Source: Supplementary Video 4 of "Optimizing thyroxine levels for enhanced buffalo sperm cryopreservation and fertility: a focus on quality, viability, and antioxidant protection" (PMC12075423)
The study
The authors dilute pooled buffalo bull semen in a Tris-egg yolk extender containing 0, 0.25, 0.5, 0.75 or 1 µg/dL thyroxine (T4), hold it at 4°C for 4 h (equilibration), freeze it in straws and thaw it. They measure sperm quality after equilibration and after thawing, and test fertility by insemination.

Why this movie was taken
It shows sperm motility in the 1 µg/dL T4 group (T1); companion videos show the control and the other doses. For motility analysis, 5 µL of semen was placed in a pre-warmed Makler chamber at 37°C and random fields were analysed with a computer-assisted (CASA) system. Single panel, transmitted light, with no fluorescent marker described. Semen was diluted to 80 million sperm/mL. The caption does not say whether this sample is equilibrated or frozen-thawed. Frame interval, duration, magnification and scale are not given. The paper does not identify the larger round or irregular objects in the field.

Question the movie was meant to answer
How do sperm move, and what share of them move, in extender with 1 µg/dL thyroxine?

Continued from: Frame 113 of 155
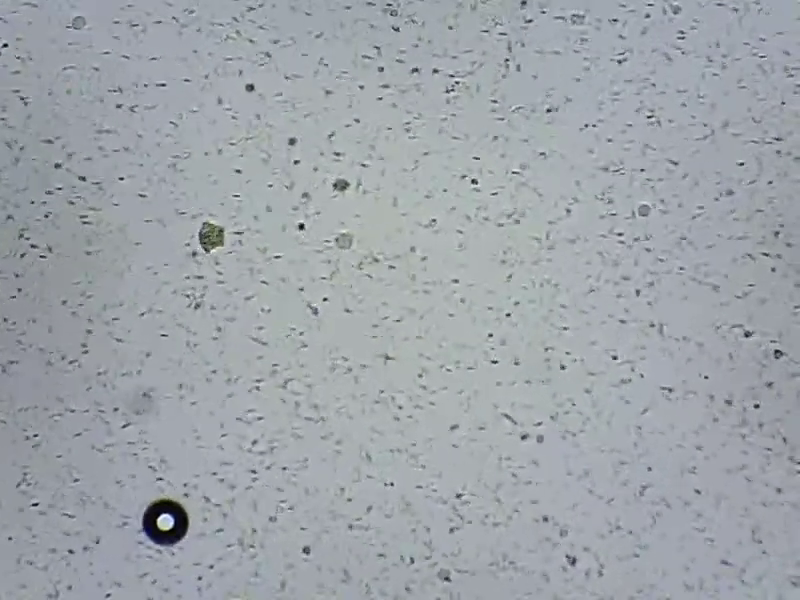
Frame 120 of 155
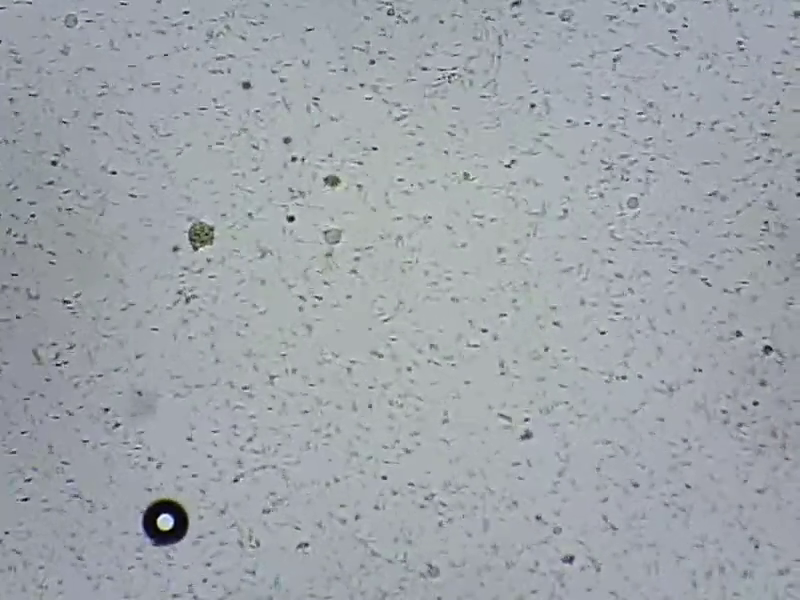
The sperm are still swimming without visible slowing. Their heads are largely redrawn between moments and mostly single, while inert bodies creep by a fraction of their width to about a width or two, so flagellar beating still best explains most of the rearrangement.

The small speck at the granular body's edge steadily pulls away, drifting nearly twice as far, so my suggestion that it was attached looks wrong. It probably lies in a faster fluid layer, although a loose contact could have given way. The speckled group now drifts at about the same pace as the granular body, so its earlier lead was not sustained; it may have changed depth, or its loose outline may have misled me. It still fits a loose aggregate.

Beyond the central bodies, the pale globule reaches the nearly stationary dark particle, and the two appear as one spot. They may have touched or merely overlap at different depths. The motile share remains unmeasured.

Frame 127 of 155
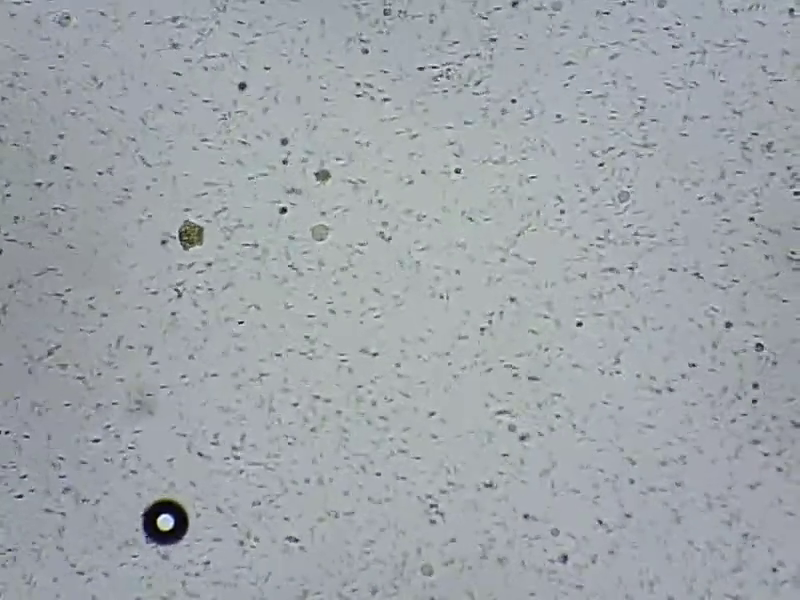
The sperm are still swimming without visible slowing. Heads are largely redrawn and mostly single, while inert bodies drift by less than a width up to about two widths, so flagellar beating still best explains most of the rearrangement.

Beyond the central bodies, the pale globule comes out on the far side of the slow dark particle, still intact. They therefore only overlapped, or touched briefly without sticking, as expected for bodies carried at different depths. As the globule passes close to the slender rod, the rod swings to a flatter tilt, as a passively carried immotile sperm or fibre would in disturbed flow.

The speck beside the granular body now nearly keeps pace with it, so my suggestion that it lies in a steadily faster layer is weaker; it may have changed depth. The granular body looks five-sided again, consistent with turning.

The speckled group keeps a dark core with a few dashes spreading from it, and it drifts on unchanged in pace after the video refreshes. This again favours a small aggregate, perhaps with sperm stuck to a particle, although swimmers may also cross it. The motile share remains unmeasured.

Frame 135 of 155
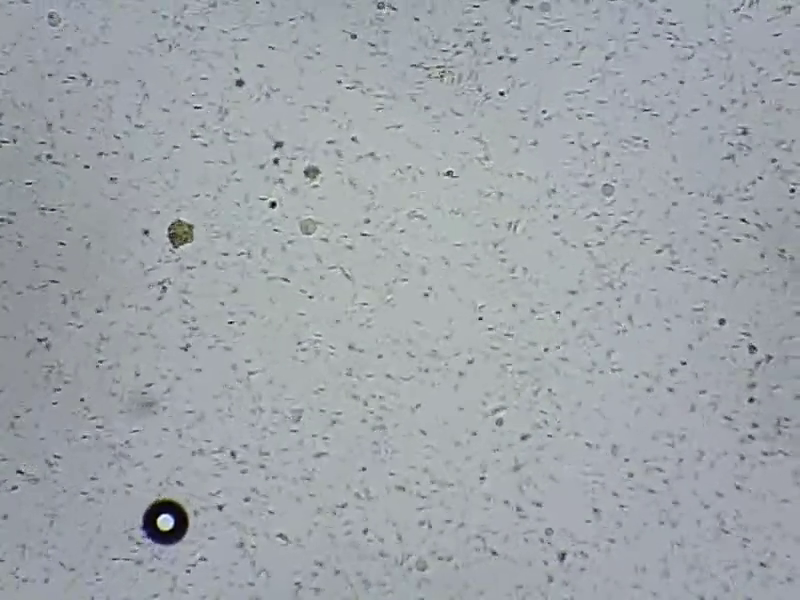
The sperm are still swimming without visible slowing. Their heads are largely redrawn and mostly single, while most inert bodies drift about half a width to a width or so, so flagellar beating remains the best explanation for most of the rearrangement.

The speck beside the granular body pulls clear again, drifting nearly twice as far, which revives the idea that it rides a faster fluid layer after its brief pause. The small dark body near the pale disc, by contrast, keeps pace with it instead of outrunning it. Particles therefore seem to change depth, or the local flow varies, and no fixed layer suits each one.

A dark, elongated body about twice as long as an ordinary head creeps slowly with the drift near the bubble, with a thin strand trailing from one end. It could be an immotile sperm in slow fluid at the glass, or debris.

Around the dark core of the speckled group, several elongated dashes appear, share a slant for a few moments and then become less distinct as the core drifts on. They could be sperm held against a particle, or passing swimmers; compression makes this uncertain. The motile share remains unmeasured.

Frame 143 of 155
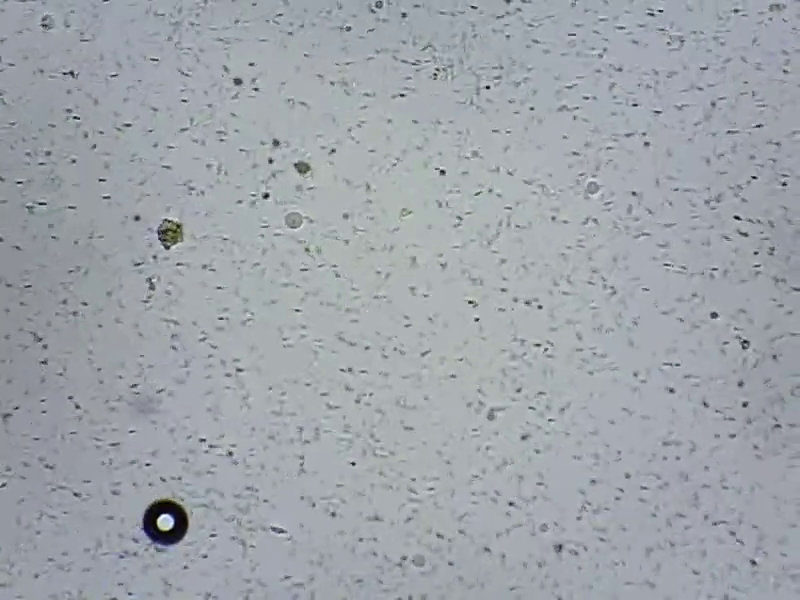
The sperm are still swimming without visible slowing. Their heads are largely redrawn and mostly single, while drifting bodies move about half a width to a width, so flagellar beating still best explains most of the rearrangement.

The speck beside the granular body stops pulling ahead and instead slides steadily sideways past it, which argues against my idea of a simple faster layer. The pale disc now outpaces the small dark body beside it, reversing their earlier order. Such particles probably meet changing local currents, perhaps stirred by swimming sperm, or change depth.

The slender body beside the bubble sharpens to show a pale centre and still trails a thin strand. It creeps less than a head length with the drift and survives a refresh of the video, so it is a real object making no headway. An immotile sperm lying at the glass, with a stretch of its tail in view, would look like this, but the body is about twice as long as an ordinary head, so debris or another cell remains possible. The dark core of the speckled group keeps pace with the granular body as the dashes around it change. The motile share remains unmeasured.

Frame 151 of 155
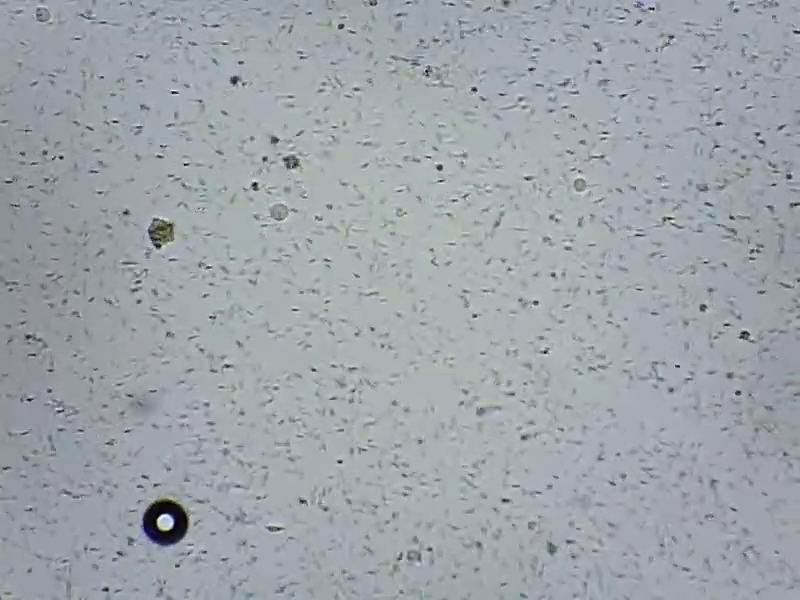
The sperm are still swimming without visible slowing: heads change places before the final moment and stay mostly single, while most drifting bodies move half a width to a width. The field then sharpens abruptly as the video refreshes and many heads are redrawn at once, so that last rearrangement should not be counted as swimming.

The slender body beside the bubble survives this refresh too. It swings to a flatter tilt and shifts only slightly with the drift, so it is being turned and carried by the fluid without swimming. This supports an immotile sperm held at or near the glass, though debris would look similar.

The aggregate around the dark core below the granular body looks sharper after the refresh, as a stack of similar dashes in the place it already occupied. These may be several sperm held against the particle, but the stack was not seen forming, and their attachment cannot be established. The motile share remains unmeasured, and thyroxine's contribution cannot be judged without the control.

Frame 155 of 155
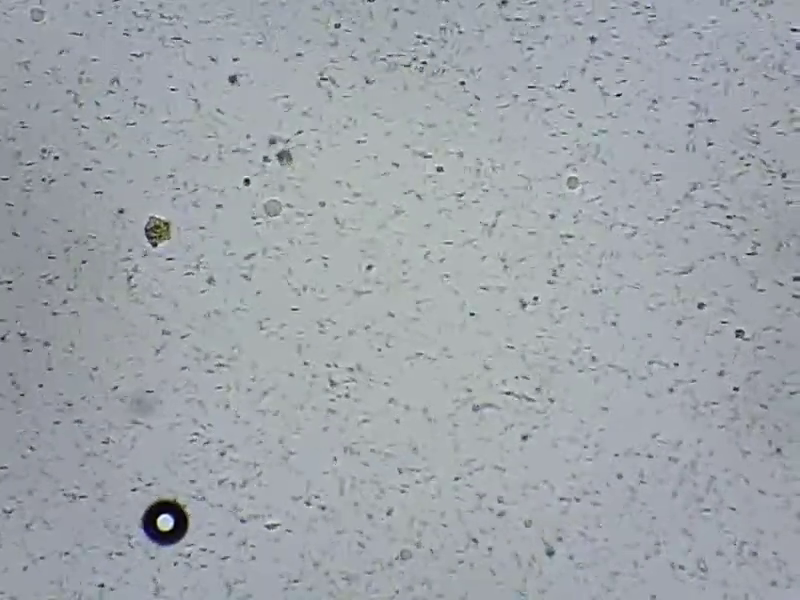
The sperm are still swimming at the end of the movie, with no visible slowing. Their heads are again largely redrawn and mostly single, while the inert bodies drift only a fraction of a width to about one width, so dynein-driven beating still best explains most of the rearrangement.

The stack of dashes below the granular body loosens almost at once into a sparse column around the dark core. Some of the dashes were probably passing sperm, but the core itself persists and drifts on with whatever is attached to it. The slender body beside the bubble creeps on slightly and looks shorter, probably by turning; it shows no propulsion, but its identity as an immotile sperm stays unproven. A slender dash lies beside the spiky central body, possibly a sperm touching it.

Overall, the movie supports sustained, widespread motility over a short span in 1 µg/dL thyroxine. About one resolvable head in seven simply rides the drift in a straight line for eight frames, so some cells are probably not swimming, or swim too weakly to show. That is not a motile share, because many heads are lost between frames. Swimming speed is not measurable, and one field per dose cannot show the hormone's effect.

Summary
Buffalo sperm swim by using dynein to slide axonemal microtubules and bend the flagellum. From other work, glycolysis and midpiece mitochondria supply the ATP, while egg-yolk lipoproteins protect membranes during cooling. The movie shows the resulting movement, not these molecules. Only frame numbers give the timing.

At frame 1 the sperm lie mostly single. By frame 10 their arrangement is almost completely redrawn, and this continues to frame 155. The head pattern loses its resemblance to itself at the same rate throughout, so the cells do not slow, and there is no widespread clumping. Inert bodies reveal what flow contributes: the granular body, pale discs and small dark body are carried the same general way, about one head length in every five to ten frames, while the bubble and at least one dark particle stay fixed. The extender therefore drifts, and swimming probably causes most of the sperm rearrangement.

The drift is uneven. The small dark body overtakes the pale disc and pulls ahead between frames 17 and 106, then loses about 40% of that lead by 155. The granular body alternates between rounded and angular outlines, probably by turning. Two slender rods, one beside the fixed dark particle (frames 29–151) and one beside the bubble (frames 120–155), creep slowly and turn without any propulsion. They are probably immotile sperm or fibres.

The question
The movie answers this partly. It supports widespread active swimming in 1 µg/dL thyroxine: sperm are rearranged much more than drifting bodies between closely sampled moments, as in frames 10–17, 73–81 and 113–120. About one resolvable head in seven rides straight along the drift for eight frames, against about six in ten in the control movie, where the heads mostly keep their arrangement. Video compression alone therefore does not erase the pattern, and non-swimmers are probably scarcer here. The comparison is weak: there is one field per dose, frame intervals are not given, the control drifts more slowly and is more crowded, and neither caption says whether the sperm had been frozen.

How the sperm move is less clear. Tails are barely resolved, and almost no cell can be followed along a path away from the drift, so progression, straightness and speed are unknown. The share moving is not measurable either, because many heads are lost between frames. Video refreshes every 15 frames, including that at frame 151, redraw heads abruptly and cannot count as swimming. Thyroxine's effect cannot be judged from these movies.

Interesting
1. Neighbouring inert bodies change relative speed, especially the small dark body and pale disc (frames 17–155). Dense swimming might stir the extender, or particles might change depth. Makler chambers are made only about 10 µm deep, and the disc is nearly two head lengths across, so it probably has little room to change depth. The uneven transport is clear; its cause is uncertain. Tracking added beads with live and immobilised sperm at several depths would separate these.

2. About seven in ten heads lie within 30° of one axis throughout. It is not the drift axis, and most companion movies show it whatever their drift direction, so imaging bias is more likely than a response to flow. Bull sperm can swim upstream in shear along channel walls (PMC4031982), but head-to-tail direction is not resolved here, so the movie neither shows nor excludes this. Rotating the camera, then imaging faster in controlled flow with and without thyroxine, would test it.

3. Some objects travel without swimming: the two slender rods, and the speckled aggregate around a dark core near the granular body (frames 91–155). Both kinds persist through video refreshes, so they are real. They could be immotile sperm, alone or stuck to yolk material, which could also trap swimmers briefly. Confidence is low because fibres and passing cells look similar. High-magnification, uncompressed imaging with viability and leukocyte stains, in clarified versus ordinary extender, would test it.

